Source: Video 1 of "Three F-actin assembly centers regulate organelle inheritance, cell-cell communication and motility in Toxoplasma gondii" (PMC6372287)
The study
The authors combine a fluorescent F-actin probe with disruption of the parasite's three formins (actin nucleators) and other motility factors, to ask which actin filaments each formin makes and what they are used for. Parasites grow inside a vacuole in human foreskin fibroblasts, joined at their basal poles to a central residual body.

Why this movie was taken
It shows the wild-type (RH strain) case. The parasites stably express an actin chromobody fused to GFP (Cb-GFPTy), shown in green, which binds F-actin; unbound probe can give diffuse signal. The host cells are not labelled. About 24 h after infection the culture was stimulated with 5 µM BIPPO, a phosphodiesterase inhibitor used to induce egress from host cells. Single panel, live widefield imaging, 100x oil objective. The methods state 25 frames per second; whether playback is real time and the exact moment of BIPPO addition are unsure. No clock or scale bar is visible in the frames supplied.

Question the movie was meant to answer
Where is F-actin in the parasites after stimulation, and does its distribution change over time?

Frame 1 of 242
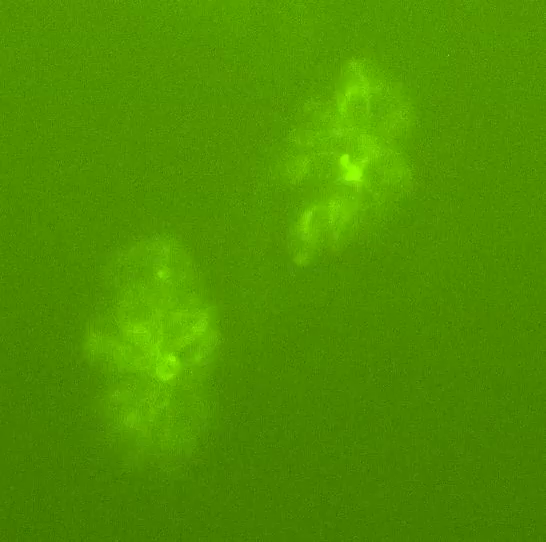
Two vacuoles of Toxoplasma tachyzoites sit in unlabelled fibroblasts, and the parasites in each are still clustered as a group, so egress has not visibly begun. Parasites dividing inside a vacuole stay joined at their basal poles to a residual body. In earlier work, F-actin there and in connecting tubules linked sister cells and let them exchange material.

The chromobody fits that arrangement here. Its strongest signal is a compact, lobed mass in the middle of one vacuole and a small ring in the other, probably residual bodies rich in F-actin. Around them the parasites are faint, some showing as elongate outlines with weak internal patches. This dim signal may be unbound probe, short filaments or out-of-focus light, so no apical or basal enrichment can be assigned within individual cells yet.

BIPPO blocks breakdown of cyclic nucleotides. Raised cGMP is known to activate protein kinase G, which drives calcium release, microneme secretion and the actin–myosin motor used for gliding. Formins supply the filaments: in other work, formin 1 acts at the apical tip, formin 2 near the apicoplast and formin 3 mainly toward the basal pole and residual body. The experiment asks whether stimulation shifts F-actin from the shared network to sites within each parasite. Whether BIPPO is already acting is uncertain.

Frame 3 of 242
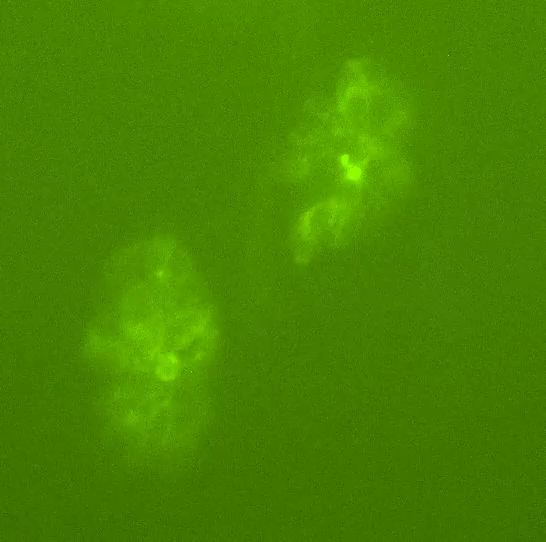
The parasites are still held as clusters around their shared actin centres, and no cell has changed place or pulled away, so gliding and egress have not visibly started in either vacuole. The chromobody stays concentrated in the same central structures, which suggests that the F-actin of the residual bodies has not yet been dismantled or redistributed. The larger lobe of the bright mass looks slightly rounder and the ring in the other vacuole less open. Such small changes could come from filaments rearranging or from a slight focus shift, and two frame steps cannot separate them.

The internal patches in the parasites shift subtly, but none builds up steadily at one pole. If BIPPO is already present, its signalling may be under way without a visible actin response. The dimming extends to areas without parasites, so it does not indicate filament loss.

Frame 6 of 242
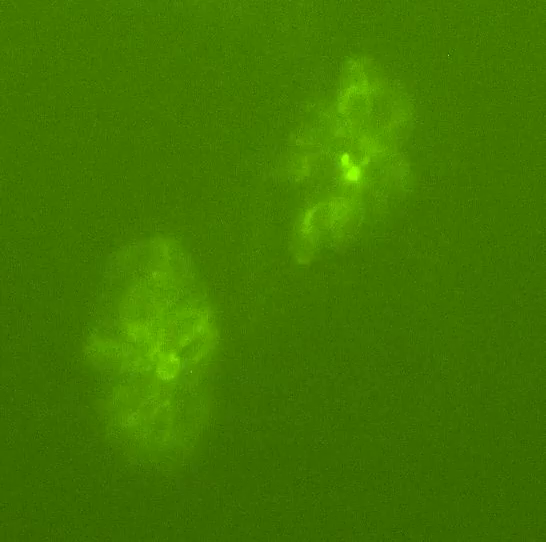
The parasites are still joined around their residual bodies, and F-actin has not visibly shifted toward either pole, so stimulation has not yet produced a motile response. The central mass in one vacuole keeps two strong lobes and a fainter side arm, a branched form that would fit actin-rich connections running from the residual body to the basal ends of several sisters, although no arm can be traced into a cell. In the other vacuole, elongate parasite outlines beside the ring now stand out better and point toward it, which supports reading the ring as their shared basal attachment.

One small chromobody spot, away from the ring near that vacuole's edge, fades steadily. It may be a short-lived actin punctum disassembling or moving out of focus; one spot cannot show a general response. The slight rounding of the larger lobe noted earlier has not continued, so it was probably fluctuation rather than remodelling.

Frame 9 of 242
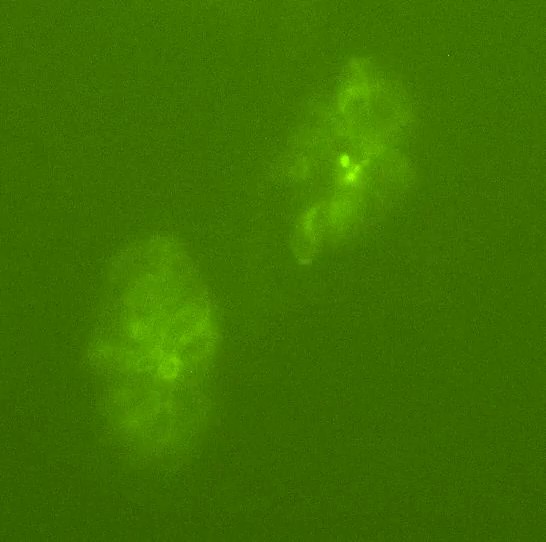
The parasites remain grouped around their residual bodies, with no egress, but the shared F-actin centre may be starting to rearrange. In the branched centre, the larger lobe has shrunk and dimmed, most clearly in the latest frame, while the smaller lobe stays bright and now looks more separate. The side arm joins the larger lobe as a thin strand, consistent with an actin-rich connection to a sister cell, though its far end is still unresolved. Filament turnover or a tilt of the structure could produce this. A focus change is also likely, because the other vacuole's ring opens as nearby parasite outlines blur.

One parasite at the edge of the branched vacuole shows a short chromobody cap at the end facing away from the centre. That end should be apical, where formin 1 nucleates actin in other work. The cap was already faintly present, so it could be early apical F-actin or simply a sharper view of the tip.

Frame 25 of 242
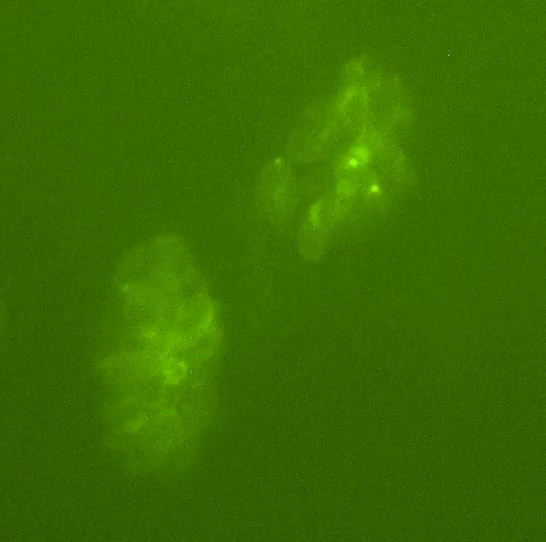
The parasites of the branched vacuole have begun to move, and their shared F-actin centre is coming apart. Its lobes first drew together into one compact mass, so the separation I suggested last time was not lasting. The mass then split into discrete spots, one of which moved quickly outward and then slowed. These spots may be residual-body fragments or actin carried at the basal poles of separating sisters.

One parasite shifts away from the cluster and turns, opening a dark gap. A chromobody spot sharpens at its end that initially faced the centre and follows it outward. That end is probably basal, making this the first sign of posterior F-actin in a moving cell; actomyosin-driven rearward flow or retained residual-body actin could explain it. The suspected apical cap on its neighbour has faded, weakening that reading.

The other vacuole keeps its ring, with only modest changes at its margin. The two vacuoles are therefore not in step, and complete egress is not yet visible.

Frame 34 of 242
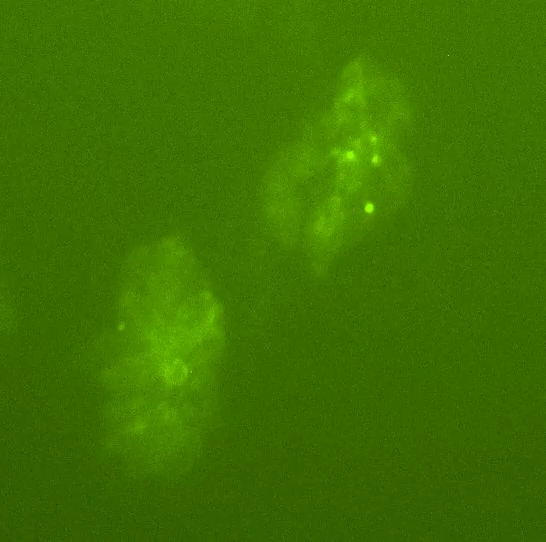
The residual-body actin of the branched vacuole keeps breaking up as its parasites rearrange. The central mass resolves into at least three chromobody spots that move apart, while the earlier outlying spot drifts farther away and becomes compact and very bright. This would fit sister cells separating, each keeping F-actin at its basal pole, but most spots cannot be assigned to a cell, and the outlying one may partly sharpen by entering focus.

The parasite next to the gap extends outward, its rounded end becoming tapered, while its internal chromobody patch spreads out. It is probably moving or tilting. The displaced parasite loses its sharp posterior spot as its outline blurs and the gap fills, so the posterior accumulation suggested last time is not shown to last; rotation out of focus could hide it.

The other vacuole is now active too: a chromobody spot sharpens and travels steadily along its margin, perhaps on a moving parasite's pole. Its ring persists, so this movement does not require its actin centre to collapse first. No parasite has clearly egressed.

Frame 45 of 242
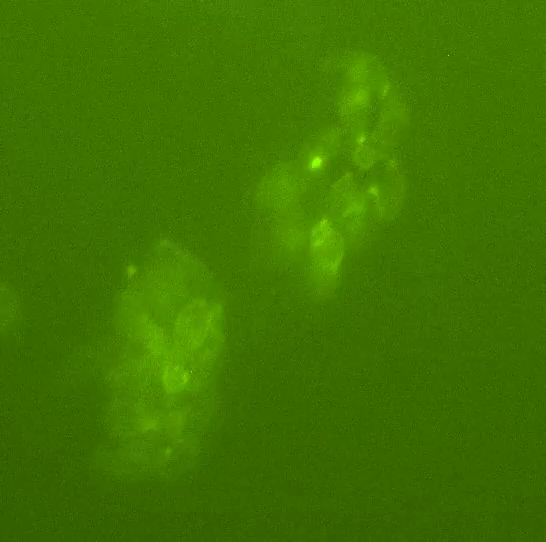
The parasites of the branched vacuole keep rearranging, and their shared actin centre is emptying. Two central chromobody spots travel together toward the gap and become one bright focus, either joining or overlapping in projection, while others move off to the opposite side. Where the bright mass had been, a dim ring about a quarter of a body length across comes into view. It resembles the other vacuole's ring and is probably the residual body, now holding much less actin. In ionophore-treated vacuoles of other work, the F-actin network collapses but the residual body stays intact and is left behind (PMC5375643).

The very bright outlying spot drifts toward the tapered parasite, broadens against its flank and is lost as a separate point. It may lie on that cell or on a neighbour passing over it; uptake of the actin cannot be inferred. That parasite slides further outward, and its outline sharpens, with chromobody at its inward, probably basal, end and along one side. This is compatible with posterior and cortical F-actin in a moving cell, but improved focus contributes.

In the other vacuole, the travelling marginal spot fades out, and a different one appears nearly a body length back, close to where the first began. Its ring persists, and neither vacuole shows clear egress.

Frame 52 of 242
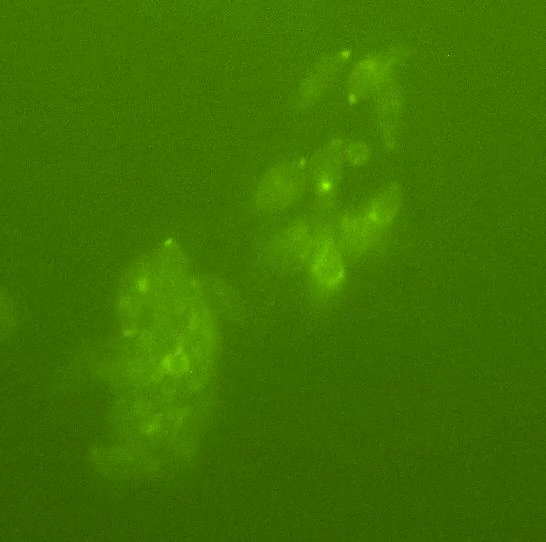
The parasites of the branched vacuole are now dispersing as individual motile cells, and two of them give the clearest evidence so far for posterior F-actin. One slides outward with a chromobody spot that follows at its rear. A second, elongate parasite swings out beside it and curves back along the flank of the cluster, with a spot sharpening at its trailing end. Myosin-driven rearward transport of filaments during gliding would produce this, and retained residual-body actin remains possible. Formin 3 nucleation at the basal pole may add to it but is not essential, because in a companion movie parasites lacking formins 2 and 3 also gain rear foci. The dim ring stands clear of the departing cells, as a residual body left behind would.

The focus that seemed to have merged separates into a small spot beside a rounded parasite and a brighter one that moves away from the gap, so the earlier union was probably overlap or brief contact. The tapered parasite now has its crescent of signal at the outward end, which weakens my basal reading there.

In the other vacuole, a spot sharpens at its tip and a faint parasite appears beyond its flank, possibly starting egress, while the ring shifts slightly but persists.

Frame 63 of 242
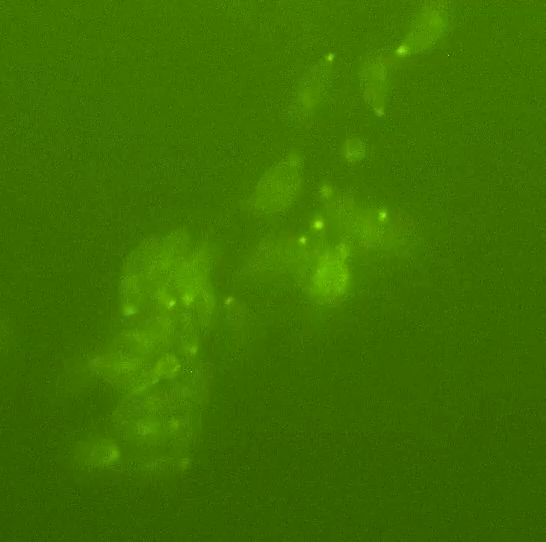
The parasites are now leaving, and basal F-actin travels with them. At the outer edge of the branched vacuole, one parasite glides about a body length away from its neighbour, slowly at first and then faster. A chromobody spot dims, then becomes bright and compact at its trailing end. The neighbour follows more slowly with a spot at its rear, and a third drifts away from its spotted end. Repetition across cells makes posterior F-actin a shared feature but does not say how it got there, since sisters joined at their basal poles could each keep some residual-body actin. A companion movie argues that such retention is not required: parasites lacking formins 2 and 3 begin without bright shared foci, yet gain rear foci as they separate. With unlabelled hosts, crossing of the host membrane cannot be confirmed.

Inside the cluster, the brightest focus moves steadily toward the rounded parasite while other spots sharpen or fade; their owners remain unclear. The rounded parasite's crescent becomes diffuse, so it does not establish a pole.

The other vacuole is now loosening. Several spots appear, gaps open, and the parasite beyond its flank slides away with a spot behind it. The ring persists but deforms, probably pulled or tilted as neighbours move.

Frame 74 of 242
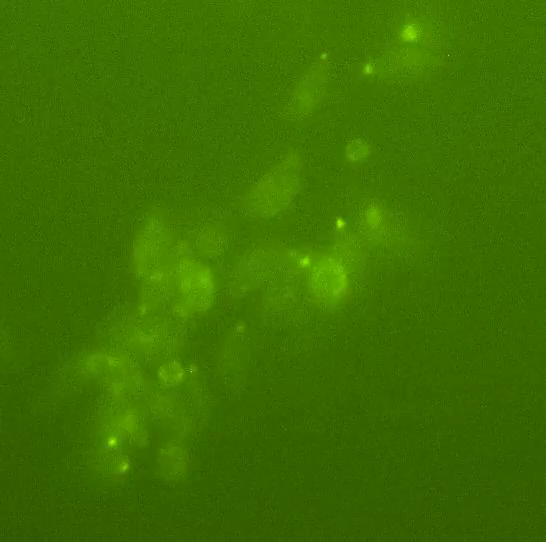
The parasites keep leaving, and F-actin stays at the rear even while a cell turns. At the outer edge of the branched vacuole, the second parasite swings round and follows the leader, fast at first and then slowing, with its compact chromobody spot trailing throughout. The leader's spot also advances and slows as its body blurs. A pole that stays marked through a turn supports actin maintained at the basal end, whether by motor-driven rearward flow, formin 3 nucleation or retained filaments. The third parasite hardly moves but keeps a smaller spot, so posterior actin does not require continuous gliding.

In the other vacuole, the parasites spread apart, and the one beyond its flank slides on behind a dimming rear spot. The ring loses a strand that ran from it and becomes rounder while remaining nearly in place. This would fit a residual body detaching from a sister cell and being left behind, although loss of focus could hide the strand. Several spots here fade, while two bright ones sharpen at the vacuole's far end.

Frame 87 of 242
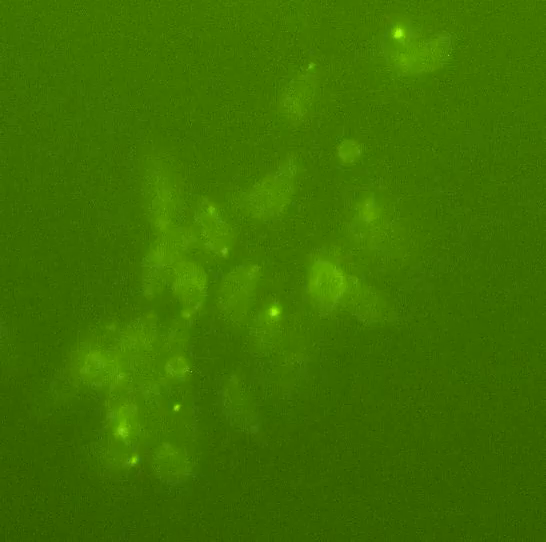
The parasites are now gliding apart in several directions, and a posterior F-actin focus recurs in separate cells. One crosses the gap between the two vacuoles at a fairly even pace. The chromobody spot at its trailing end first dims by about a third, then becomes round and very bright as its body blurs. Another slips past the rounded parasite and emerges beyond it, its rear spot dimming. At the outer edge, a parasite bends into an arc as the spot behind it fades. Rearward actin flow or actin kept at the basal pole would produce these foci, but their changing brightness probably also reflects focus.

One parasite coming into focus complicates a purely basal pattern: it has a spot at each end and shifts toward the one seen first. Apical formin 1 activity could explain the leading spot, though an overlapping neighbour could too.

In the other vacuole, a small focus leaves the ring's edge and sharpens as it moves off, perhaps on a departing sister's basal pole. The ring stays nearly in place and does not weaken, so a residual body may be left behind with its remaining actin.

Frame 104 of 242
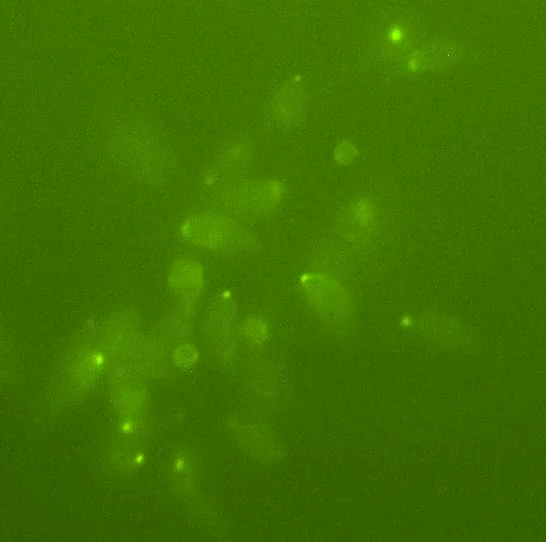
Posterior F-actin is now the common pattern among the departing parasites. The parasite that slipped past the rounded one glides outward at a fairly steady pace, its trailing chromobody spot bright again. The rounded parasite becomes elongate and drifts away from a newly sharpened rear spot. In the other vacuole, two parasites extend outward late in the interval with spots at their inward ends. The pattern recurs in cells at different stages, so it is tied to the basal pole. Rearward flow, local assembly and retained actin would all place it there, and improved focus helps reveal several spots.

The two-ended parasite keeps both spots as it moves and turns, which argues against chance overlap. Its leading spot then blurs while the rear one lasts longer, so brief apical actin, perhaps made by formin 1, remains possible.

The bright focus in the gap slows, loses more than half its peak brightness and broadens into a hollow-looking disc, probably by defocus. Over the same time the two persistent rings, one at each former actin centre, keep their width and brightness. They are therefore unlikely to be foci drifting out of focus in this way, and still fit residual bodies left behind.

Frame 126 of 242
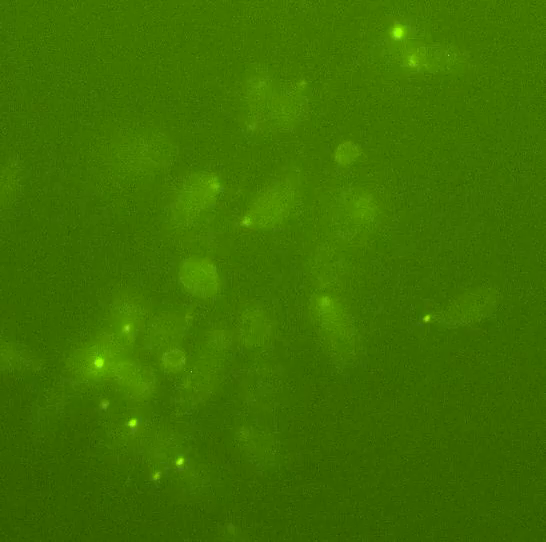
The parasites are gliding independently, and two of them give a strong test of polarity: lying side by side in the loosened cluster, they slide past each other in opposite directions, each with its chromobody spot at the trailing end. Whole-field drift cannot produce this, so posterior F-actin follows each cell's own direction of travel. Both spots tighten, dim and partly recover while the cells keep moving and turning, which suggests a repeatedly renewed actin pool, although focus changes contribute. Farther out, a parasite curves as it advances, its compact rear spot still behind it.

What is probably the two-ended parasite moves outward with faint spots at both ends, so its leading spot has not vanished for good; overlap with a neighbour now obscures it.

Parasites that have nearly stopped at the outer edge keep their spots, so accumulated actin outlasts movement. The defocused disc in the gap broadens and fades, whereas the rings at the two former actin centres stay nearly in place at the same width. That contrast supports residual bodies left behind, although without a marker neither is confirmed.

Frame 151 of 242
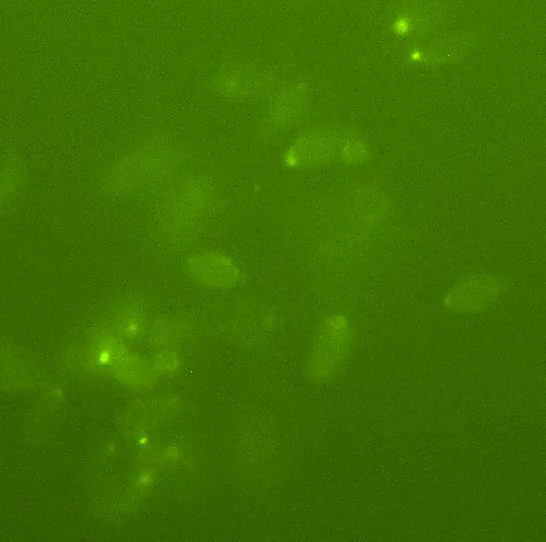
The parasites keep gliding with F-actin at the rear, but the size of that focus varies within a single cell. Of the two that slid past each other, one carries on: its chromobody spot tightens, then broadens into a cap as the cell turns, and tightens again behind it, as expected if rearward flow keeps replenishing a basal pool. The other stalls and blurs, hiding its spot.

A parasite on the far side gives better evidence for loss. Its rear spot dims while its body sharpens and draws up short, so focus alone is a weaker explanation; filaments may be disassembling or dispersing. Another cell elongates, probably tilting into view, without a strong focus, so posterior accumulation is not constant in every parasite.

In the lower group, a spot sharpens behind a parasite moving into the cluster, then fades. The turning parasite ends against a persistent disc that mimics a leading patch; such overlap cautions against assigning apical F-actin from single views.

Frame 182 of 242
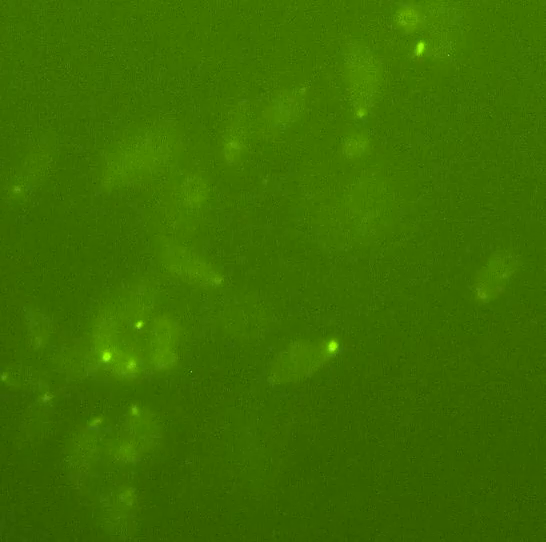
The parasites are still gliding, and one cell now shows F-actin gathering at its rear. Beside the loosened cluster, a parasite begins with only a diffuse chromobody patch at one end. The patch gathers into a compact, very bright spot, roughly tripling in peak brightness, while the cell mainly pivots by about 45 degrees and its rear pole shifts only a quarter of a body length. Its outline stays sharp and its total signal nearly constant, so probe is being redistributed within the cell and focus alone is a weak explanation. Because the gathering needs little forward travel, it cannot simply be a by-product of sustained gliding. Rearward transport by the motor, or filament assembly at the basal pole, could produce it.

The parasite that had ended against the disc pivots sharply and glides off, its rear spot behind it, leaving the disc nearly in place. This confirms that the apparent leading patch was not part of that cell.

The far-side parasite moves on at much the same pace with only a faint rear spot, far short of the one it lost. A neighbour without a focus thins and shows a small trailing spot late on, though tilting may reveal it. In the lower groups, foci sharpen and shift, but most cannot be assigned to cells.

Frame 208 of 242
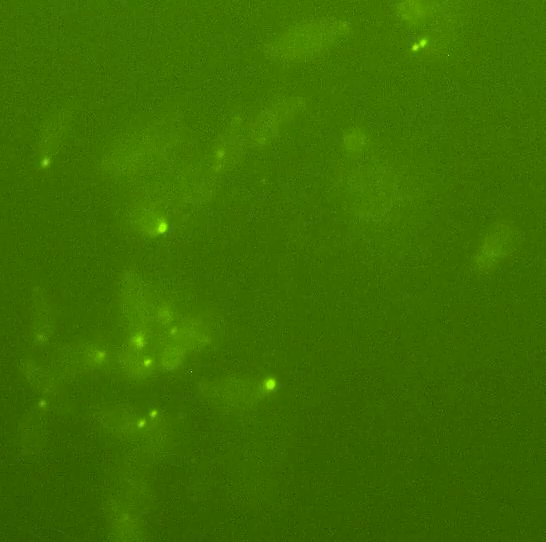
The parasites keep gliding with F-actin at the rear, and the amount there varies with the cell more than with speed alone. The parasite that gathered a bright posterior focus glides fairly steadily past the cluster, its compact chromobody spot trailing even as its body blurs. That persistence fits actin held at the basal pole by continued rearward flow. The one that left the disc moves fast while turning, then slows, yet its rear spot stays weak, so gliding does not need a large accumulation. In contrast, a parasite at the far edge brightens its rear spot as it speeds up late on.

Another parasite near the cluster backs its diffuse tip with a suddenly bright posterior focus as its body appears shorter. Actin may have gathered there, but tilting would produce both changes.

Among the stalled cells, one focus resolves into two close spots, perhaps neighbouring basal poles or a divided actin remnant. Within the cluster, one spot advances steadily as a wedge-shaped body extends ahead of it, repeating the posterior pattern.

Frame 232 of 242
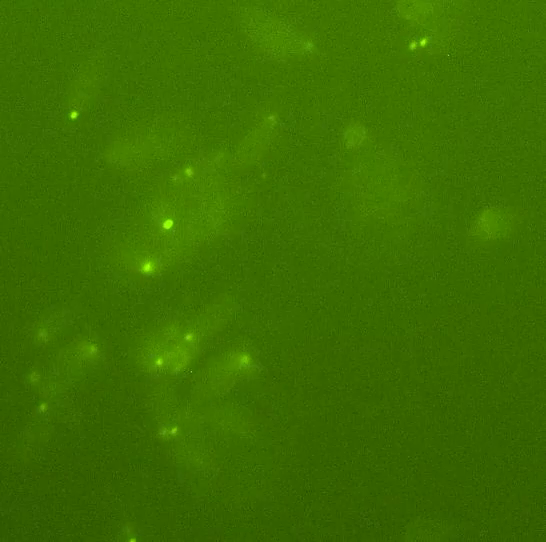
The parasites are still gliding with F-actin at the rear, and cells that stop or slow differ in whether they keep it. The wedge-shaped parasite leaves the cluster, bending as it advances, while its rear chromobody spot tightens from a diffuse patch into a bright focus. A neighbouring spot stays behind and fades, so the focus belongs to the departing cell. This again fits rearward actin flow, although refocusing may sharpen it.

The far-edge parasite makes a quick dash and then stops, yet its rear focus stays compact and bright, so stored filaments outlast the motor burst. In contrast, the parasite passing the cluster slows and swings round as its very bright focus dims and broadens. Its body outline persists, allowing partial disassembly or dispersal, but the broadening also suggests that the pole left focus. My earlier inference that continued flow holds its actin there therefore applies only temporarily.

Farther out, a parasite turns and speeds up late with only a modest trailing spot, again showing that gliding does not require a large accumulation.

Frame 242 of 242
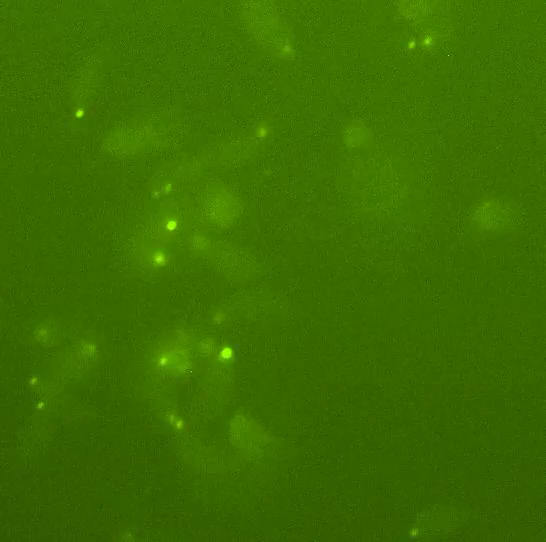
The parasites end the movie still gliding and turning, most with F-actin at the rear. One leaves the loosened cluster, slowly and then with a late jump, its chromobody spot trailing but fading and broadening. Another drives inward past the cluster, its body appearing longer as its rear spot sharpens, though tilting into focus could produce both changes.

Beside the cluster, a parasite pivots and swings its spotted end inward while that spot nearly doubles in brightness. Actin may be gathering at the basal pole without much forward travel, but the body blurs meanwhile, so a focus shift may contribute. A broad parasite below it sharpens without showing a comparable focus, so strong accumulation is not universal.

The paired spots among the stalled cells move farther apart, favouring two separate structures, perhaps neighbouring basal poles.

Overall, actin shifts from shared centres to dynamic posterior foci, while at least one dim ring stays near its former centre. This fits rearward flow, but the movie alone cannot separate transport, basal assembly and retained residual-body actin. A companion movie in which parasites lacking formins 2 and 3 still form rear foci makes formin 3 nucleation dispensable. Apical actin remains unproven.

